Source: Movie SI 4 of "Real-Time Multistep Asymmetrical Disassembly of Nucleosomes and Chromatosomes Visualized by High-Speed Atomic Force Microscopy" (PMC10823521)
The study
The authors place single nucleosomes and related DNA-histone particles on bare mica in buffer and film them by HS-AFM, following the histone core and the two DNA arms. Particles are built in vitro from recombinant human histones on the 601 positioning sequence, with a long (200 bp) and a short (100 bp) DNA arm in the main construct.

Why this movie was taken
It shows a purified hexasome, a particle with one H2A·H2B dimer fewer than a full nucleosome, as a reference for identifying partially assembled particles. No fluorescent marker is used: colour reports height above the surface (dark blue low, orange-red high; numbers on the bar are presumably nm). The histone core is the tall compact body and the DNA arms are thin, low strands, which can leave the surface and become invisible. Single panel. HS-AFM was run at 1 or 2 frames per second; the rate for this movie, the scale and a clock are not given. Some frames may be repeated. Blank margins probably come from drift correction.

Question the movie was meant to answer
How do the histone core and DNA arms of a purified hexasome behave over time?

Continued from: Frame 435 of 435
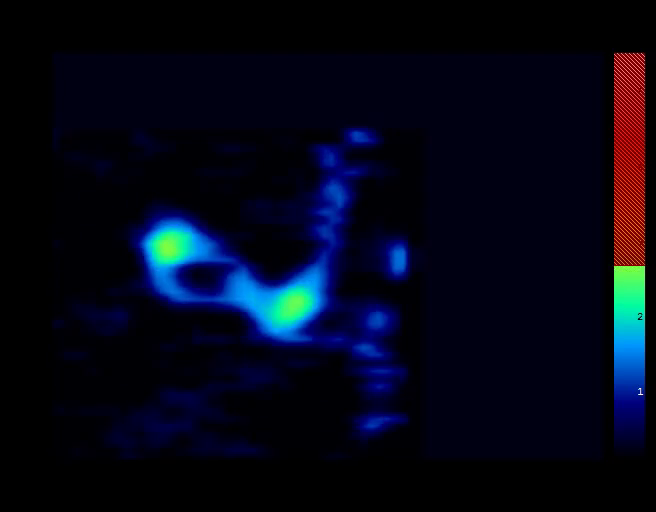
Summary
In a hexasome, an (H3·H4)₂ tetramer and one H2A·H2B dimer hold wrapped DNA, while thermal motion moves the free arms over weakly adhesive mica. Times are frame numbers: there are 88 distinct scans, nearly all shown for five frames, so about 45-90 s if scanning was continuous at 1-2 scans per second. Until frame 87 the core is one compact body near 3.7 nm high, apart from brief dips, with separate arms. At frame 92 the arms come together near the core, which drops to about 3.4 nm; by frame 131 a small DNA loop appears at the exit, and from frame 132 the core stays near 2.6-2.9 nm. The DNA arms repeatedly stick to two stationary bodies and let go. Between frames 247 and 267 a mobile body, probably protein, appears beside the core and then on the joined DNA, where it remains through shape changes and swings (frames 332 and 337), while the core's tall region shrinks again. The loop opens widely around frames 382 and 407, partly closes and ends open. At frame 435 a much smaller core and the mobile body, both about 2.5-2.7 nm high, are still linked by DNA.

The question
The movie answers partly. The arms are clearly mobile: they start spread (frame 1), run together near the core (from frame 92), and repeatedly separate, stick and release farther out (frames 187-435). A compact core persists throughout but shrinks in steps: its area above 2 nm falls by about a fifth at frame 92, by about another third at frame 132, and ends near a quarter of its first value. The stationary bodies keep their heights across the first two steps, so tip effects alone are unlikely. After frame 132 the particle resembles the one in a companion movie, apparently a purified tetrasome: a core mostly 2.1-2.6 nm high, arms side by side and a loop. Unwrapping with loss of the remaining dimer is therefore plausible, but no dimer is seen leaving. After frame 262 the bound body makes this a less clean hexasome reference, and one particle cannot show what is typical.

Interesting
1. A mobile body binds the DNA (frames 262-435), keeping its distance from the core to within about 10% in most scans after frame 302. It could be a free histone or subcomplex from solution, since a separate spot lies near the core just before, or histones transferred from the shrinking core; in a companion movie one nucleosome core splits into two DNA-linked bodies with no visible arrival. Persistent binding is fairly certain; its identity and origin are not. Compare particle volumes over many particles, and add labelled dimers or a histone chaperone.

2. A DNA loop repeatedly opens and narrows beside the core (frames 131, 292, 382, 407, 435). Released DNA may be held closed by strand pairing or a crossing farther out. The loop is clear; its cause is uncertain. Measure DNA contour length, vary salt, and use tailless histones.

3. The core loses height in two early steps, the first in the scan in which the arms merge, and does not recover, all before the mobile body appears. This timing suggests unwrapping on one side, followed perhaps by dimer loss; flattening remains possible. The drop is well supported, its cause is not. Test lower tip force, crosslinked hexasomes and solution FRET on many particles.

